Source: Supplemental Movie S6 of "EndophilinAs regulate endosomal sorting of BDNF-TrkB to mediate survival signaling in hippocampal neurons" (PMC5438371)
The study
The authors ask whether the three EndophilinA proteins, known for their role in endocytosis at the plasma membrane, also have a role at endosomes, and whether BDNF, the ligand of the TrkB receptor, affects this. They use mouse embryonic fibroblasts and hippocampal neurons from wild-type mice and mice lacking all three EndophilinAs.

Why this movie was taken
It is the BDNF-treated member of a pair; the other movie shows the same markers without BDNF. Live mouse embryonic fibroblasts from EndophilinA triple-knockout mice were co-transfected with EndophilinA3-GFP (green) and Rab7-RFP (red, a late endosome marker); overlap of the two looks yellow. Cells were treated with BDNF (100 ng/ml, 30 min in the methods) before TIRF imaging with a 100x objective. Single merged panel, 9 frames. The movie legend gives 5 s per frame, but the methods say 10 s intervals over 5 min, so the timing is uncertain. No clock or scale bar is visible.

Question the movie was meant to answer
How are EndophilinA3 and Rab7 signals distributed relative to each other in BDNF-treated cells, and how do they behave over time?

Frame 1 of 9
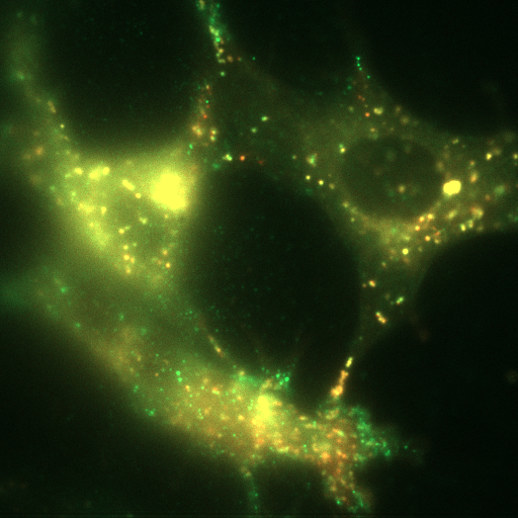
These mouse fibroblasts lack all three native EndophilinAs, so the transfected EndophilinA3-GFP is their only source of the protein family. EndophilinA binds curved membrane through its BAR domain and, in other systems, recruits dynamin and synaptojanin through its SH3 domain to help pinch off and uncoat endocytic vesicles. Rab7-RFP marks the later station, where endosomes mature, move along microtubules and fuse with lysosomes. The experiment asks whether EndophilinA3 also sits on that later compartment after BDNF. BDNF signals through TrkB, but how much TrkB these fibroblasts carry is not shown.

About 30 minutes into BDNF, EndophilinA3 appears to occupy two populations. Around the nucleus of one cell and along its processes, many puncta carry both markers, as expected if EndophilinA3 is on Rab7 endosomes. At the edges and tips of the cells, small puncta carry mainly EndophilinA3, probably endocytic sites or early carriers, while a few puncta are Rab7-dominated. Both proteins also give a diffuse cytoplasmic signal that thins over that nucleus. The large, very bright bodies positive for both may be clustered late endosomes or overexpression aggregates; saturation and out-of-focus haze make overlap there unreliable. One still frame cannot show whether the two markers travel together, nor what BDNF changed.

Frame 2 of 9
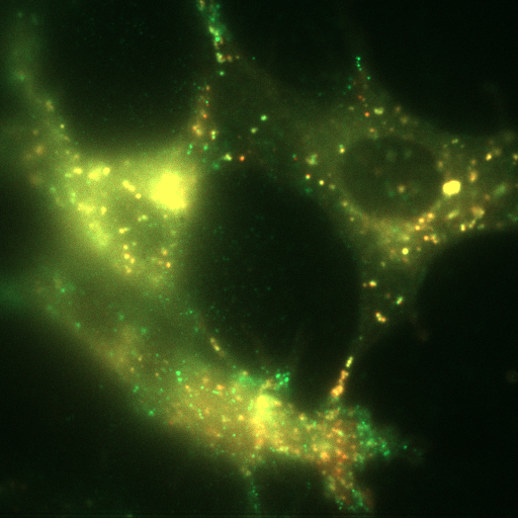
Over this one interval, most of the dual-positive compartments hold both EndophilinA3 and Rab7 and barely move. The row of puncta packed into the thin process above the lower cell's tip keeps its order and its mix of markers, as do most puncta around the visible nucleus. This persistence favours EndophilinA3 being on, or tightly attached to, late endosomes over chance overlap of passing vesicles, though two frames are weak evidence. Confinement in a narrow process, or pauses between motor-driven runs, could explain the stillness.

Some carriers do shift: the elongated dual-positive structure along the lower cell's upper margin becomes more compact, and a short cluster in the right-hand cell's lower extension changes shape, probably by small movements of adjoining endosomes. Small EndophilinA3-dominated puncta in the lower cell rearrange more, while a bright pair there stays put. Whether these are endocytic sites turning over or mobile carriers cannot be resolved at this interval.

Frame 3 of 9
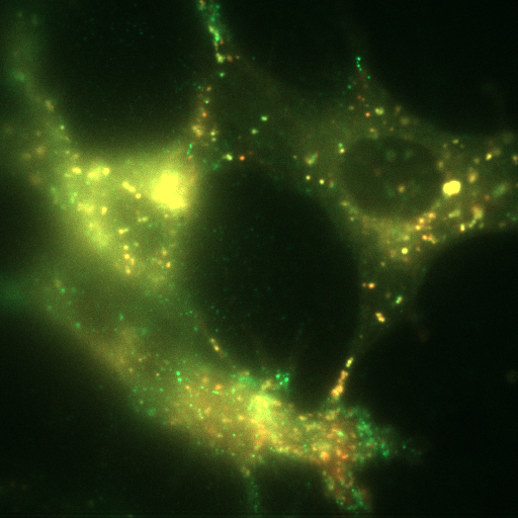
Most Rab7 compartments carrying EndophilinA3 stay tethered or paused for a third frame. The packed row in the thin process again keeps its order and marker mix, which strengthens the case for EndophilinA3 residing on late endosomes. Stationary neighbours could still overlap without sharing a membrane.

In the extension above that row, the dual-positive endosomes jiggle rather than travel. The bent cluster draws into a more compact body, probably as adjoining endosomes shift against each other, while fusion is unproven. The nearby pair stays together, but its brighter member now looks more Rab7-weighted. That might reflect EndophilinA3 leaving the membrane, but a slight movement between the two colour exposures or a focus change could do the same.

EndophilinA3-dominated puncta at the lower cell's upper edge persist as a group with only small rearrangements. This argues against all of them being brief endocytic events, although longer-lived endocytic sites or docked carriers remain possible.

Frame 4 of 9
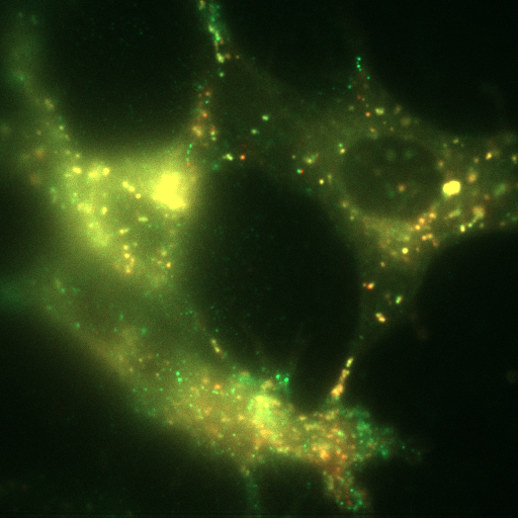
A late endosome carrying EndophilinA3 has probably made a short run in the right-hand cell. A dual-positive punctum at that cell's inner edge is gone from its spot, and a closely spaced EndophilinA3 and Rab7 pair now lies farther from the nucleus, by about a tenth of the nucleus's length, while the neighbouring punctum stays put. If the two colours are exposed in sequence, one moving endosome would appear split like this. That would mean both proteins travel on one carrier, stronger evidence than stationary overlap, although two separating vesicles, or a new arrival, remain possible. A second dual-positive endosome, lying against the nucleus, shifts a similar distance along its margin with both signals together. The bright punctum in the lower extension shows a Rab7-rich side, so it too may be moving.

At the lower cell's upper edge, one of the three clear EndophilinA3-dominated puncta fades to less than half its signal, while the two brightest hold their places. The loss of one fits endocytic turnover or a carrier leaving the focal plane, so that pool mixes short-lived and longer-lived structures. The packed row in the thin process remains tethered.

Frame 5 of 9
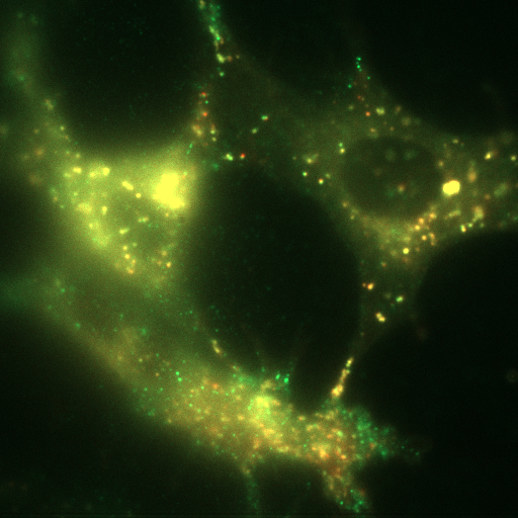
The right-hand cell's mobile late endosome now looks like a single carrier holding both proteins. Where EndophilinA3 and Rab7 lay side by side last frame, there is one compact punctum carrying both, a short step back toward the nucleus; its neighbour has barely moved. The Rab7 spot had been on the nuclear side of the pair, so this is what one endosome moving inward, imaged first for EndophilinA3 and then for Rab7, would produce. Two vesicles meeting, or one replacing another, remain possible. The reversal suggests back-and-forth motor-driven movement, which is common for late endosomes, where Rab7 can engage both dynein and kinesin adaptors [PMC9452499].

The bright punctum in the lower extension has settled where its Rab7-rich side lay, which again fits a small movement caught between the two exposures. The small Rab7-rich spot beside it was there from the start and stays put, so it is a neighbouring endosome with relatively little EndophilinA3.

At the lower cell's upper edge, the fading EndophilinA3 punctum is gone and the two bright ones hold their places, probably as longer-lived sites or docked carriers. A small punctum with both signals becomes clearer nearby, by arrival or by entering focus. The packed row remains tethered.

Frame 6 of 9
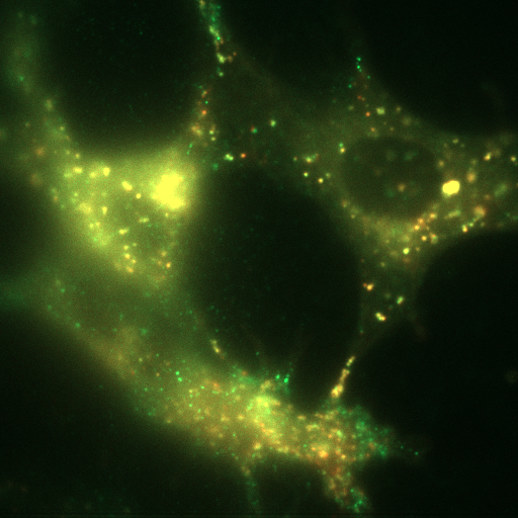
A different late endosome carrying EndophilinA3 now moves in the right-hand cell. In the thin lamella leading from its nucleus toward the brightest cell, a pair of dual-positive puncta has so far stayed almost still. The member nearer the nucleus steps inward by about a tenth of the nucleus's length and still holds both signals; last frame its Rab7 already sat slightly ahead on the nuclear side. This fits one carrier bringing EndophilinA3 and Rab7 along together, although one vesicle replacing another remains possible. Its neighbour resolves into side-by-side Rab7 and EndophilinA3 spots, with Rab7 on the side away from the nucleus. Motion between colour exposures could cause this, as could two touching vesicles separating, so the split alone does not show EndophilinA3 leaving the membrane. The endosome that ran and came back at the cell's inner edge is paused.

In the thin process, the packed row keeps its order, but its end farthest from the lower cell shifts slightly outward, opening a small gap. The row is therefore probably a string of separate endosomes with limited freedom to slide, rather than one rigid structure.

The two bright EndophilinA3 puncta at the lower cell's upper edge hold again, supporting long-lived sites or docked carriers.

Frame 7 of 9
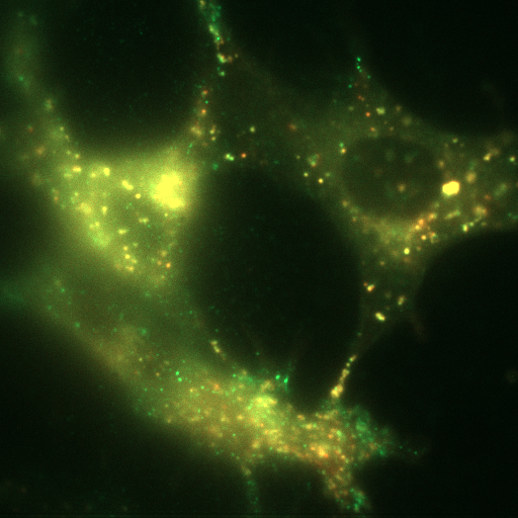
The dual-positive late endosome in the lamella has probably made a longer run toward the nucleus. Its previous spot is empty, and a fainter, blurrier, Rab7-weighted punctum appears about a fifth of the nucleus's length farther inward. If this is the same carrier, it continues the inward step of the last interval, as dynein-driven late endosomes do in other cells. Its Rab7 peak is near 60% of its earlier value but its EndophilinA3 peak only about a quarter. Rising out of the illuminated layer would dim both, so protein loss, movement during exposure or a different Rab7 endosome entering focus all remain possible.

Its neighbour, split into Rab7 and EndophilinA3 spots last frame, is again one compact punctum carrying both, where the Rab7 spot had been. That favours one endosome caught moving between exposures over lasting separation of two vesicles.

In the lower extension, an EndophilinA3-weighted punctum becomes evenly mixed: its EndophilinA3 falls while its total Rab7 does not. EndophilinA3 may be leaving it, or two touching endosomes may be turning. In the thin process, the end of the packed row divides into two puncta and the outer one slides away from the lower cell, while the rest of the row stays put. Closer to the nucleus, an elongated group of mixed endosomes becomes more compact, and the two EndophilinA3 puncta at the lower cell's upper edge persist.

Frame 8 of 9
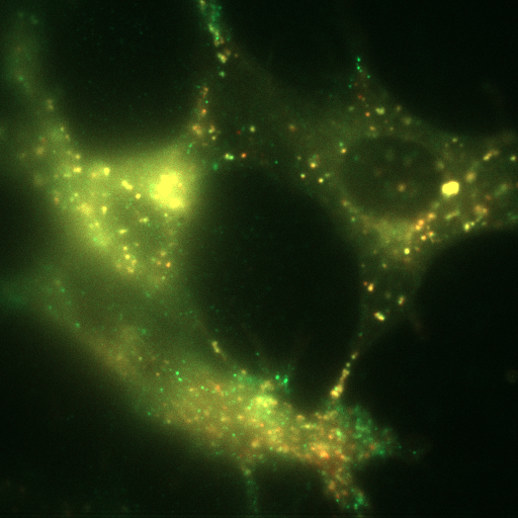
Late endosomes carrying EndophilinA3 keep shuffling near the right-hand cell's nucleus. The mixed group there resolves into one bright, compact punctum with both signals, plus a weaker spot beside it. Neighbouring endosomes separating, or one coming into focus, would explain this; fusion or new recruitment of EndophilinA3 cannot be told from it. The inner-edge endosome that ran and returned earlier shifts slightly away from the nucleus again, with both signals, while its partner stays still.

The faint Rab7-weighted punctum I linked to the lamella's inward run now holds its place. The carrier may have paused, but a separate stationary endosome becomes equally plausible, so the case for sustained dynein-driven travel weakens. Beyond its former dual-positive neighbour, where two faint spots with both signals lay, there is now one Rab7 spot and one EndophilinA3 spot. A faint carrier moving between exposures could look like this, as could two vesicles showing different markers.

In the thin process, the endosome that separated from the packed row slides farther from the lower cell and dims, while the rest of the row keeps its place. In the lower extension, the small Rab7-rich spot stands slightly farther from its dual-positive companion, supporting two endosomes with different EndophilinA3 content. The paired EndophilinA3 puncta at the lower cell's edge persist.

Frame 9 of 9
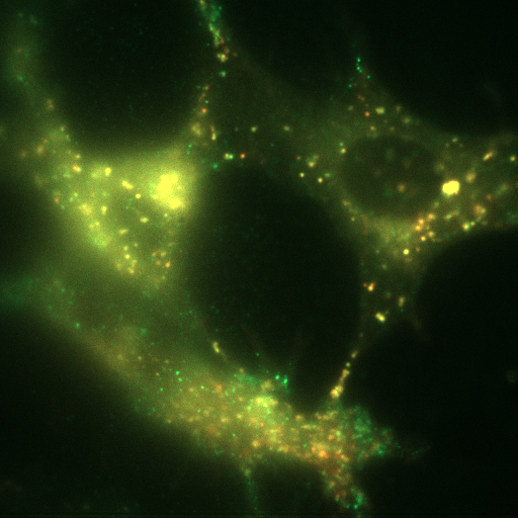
The punctum that looked Rab7-weighted in the right-hand cell's lamella now carries both proteins more evenly and sits a short step farther from the nucleus. If it is the same endosome, it paused and then reversed, which fits back-and-forth motor-driven movement better than a sustained inward run. Its earlier weak EndophilinA3 signal was then probably largely defocus or motion between exposures. The recovery is only partial, since the endosome that set out carried more EndophilinA3 than Rab7, so some protein loss or a different vesicle remains possible. Its former dual-positive neighbour barely moves.

In the thin process, the separated endosome creeps a little farther from the lower cell, while the rest of the packed row keeps its order. The lower extension's small Rab7 spot remains beside its dual-positive companion, and the paired EndophilinA3 puncta at the lower cell's upper edge persist.

Across the movie, EndophilinA3 occupies many Rab7 late endosomes, mostly tethered with a few apparently mobile, plus a separate peripheral pool with little Rab7. Whether BDNF produced this arrangement requires the untreated movie.

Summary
EndophilinA proteins bind curved membranes and are known for their role in endocytosis. Rab7 marks endosomes maturing towards lysosomes. In these EndophilinA-null fibroblasts, about 30 minutes into BDNF, EndophilinA3-GFP occupied many Rab7 endosomes around the right-hand nucleus and along processes. A second pool, with little Rab7, lay at cell edges and tips.

This arrangement lasted through all nine frames, about 40 s at 5 s per frame or 80 s at 10 s. Most dual-positive endosomes only jiggled, probably tethered or paused. Two in the right-hand cell moved more. One at its inner edge split into adjacent EndophilinA3 and Rab7 signals in frame 4 (15 or 30 s), was single again in frame 5, and then stayed close by. Another, in the lamella, stepped toward the nucleus in frame 6 (25 or 50 s), probably ran about a fifth of the nucleus's length farther by frame 7, and came slightly back by frame 9, though its identity across that run is uncertain. From frame 6 the outermost endosome of the packed row in the thin process slid away while the rest stayed put. Fusion, fission and lysosomal delivery were not resolved.

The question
The movie answers partly. EndophilinA3 and Rab7 overlap extensively but incompletely: about 55% of EndophilinA3 puncta have a Rab7 punctum within two pixels, against about 4% when one marker is shifted, and about 70% of Rab7 puncta have EndophilinA3. Single-marker puncta make bleed-through a poor explanation for all the overlap. Shared movement adds support: across moving puncta here, and in three other movies of the paper, Rab7 tends weakly to lie ahead of EndophilinA3 in the direction of travel. One carrier imaged for EndophilinA3 and then Rab7 would do this. Light microscopy cannot separate one membrane from closely docked ones, the very bright bodies are saturated, and overexpression may add overlap. It may also prolong the peripheral EndophilinA3 puncta, since excess EndophilinA2 stretched dynamin foci in other cells from about 13 s to over 100 s [PMC5663480]. The untreated cell (Movie S5) already shows overlap at least as high, about 73% of EndophilinA3 puncta, so this pair of movies gives no sign that BDNF creates the arrangement. With one field each and unknown display scaling, it cannot exclude an effect either. Nor does it show what EndophilinA3 does there.

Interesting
1. The outer end of the packed row leaves it: compact to frame 5, gapped in frame 6, and separate and dimmer by frame 9, having moved toward the right-hand cell's body. The base and middle do not shift, so uniform stretching of the process is unlikely. Release and motor-driven transport would fit, but the cause is unproven. Faster imaging with a membrane marker, with and without dynein inhibition, would test it.

2. The lower cell's tip keeps an EndophilinA3-rich fringe outside its Rab7-rich interior, but the boundary softens. The Rab7 signal in the fringe rises slightly while the whole field bleaches by about 16%, and Rab7-rich puncta become visible there from frame 5. Late endosomes may be entering a protrusive or endocytic zone, or the tip may be settling into focus. Clathrin, dynamin and actin markers, plus labelled cargo uptake, could identify the zone.

3. A punctum in the right-hand cell's lower extension is EndophilinA3-weighted through frame 6 and evenly mixed from frame 7. Its EndophilinA3 falls while its total Rab7 holds, so field-wide bleaching does not explain it. EndophilinA3 may be leaving the membrane, but rotation of two touching endosomes could mimic this. Simultaneous two-colour tracking would test it.

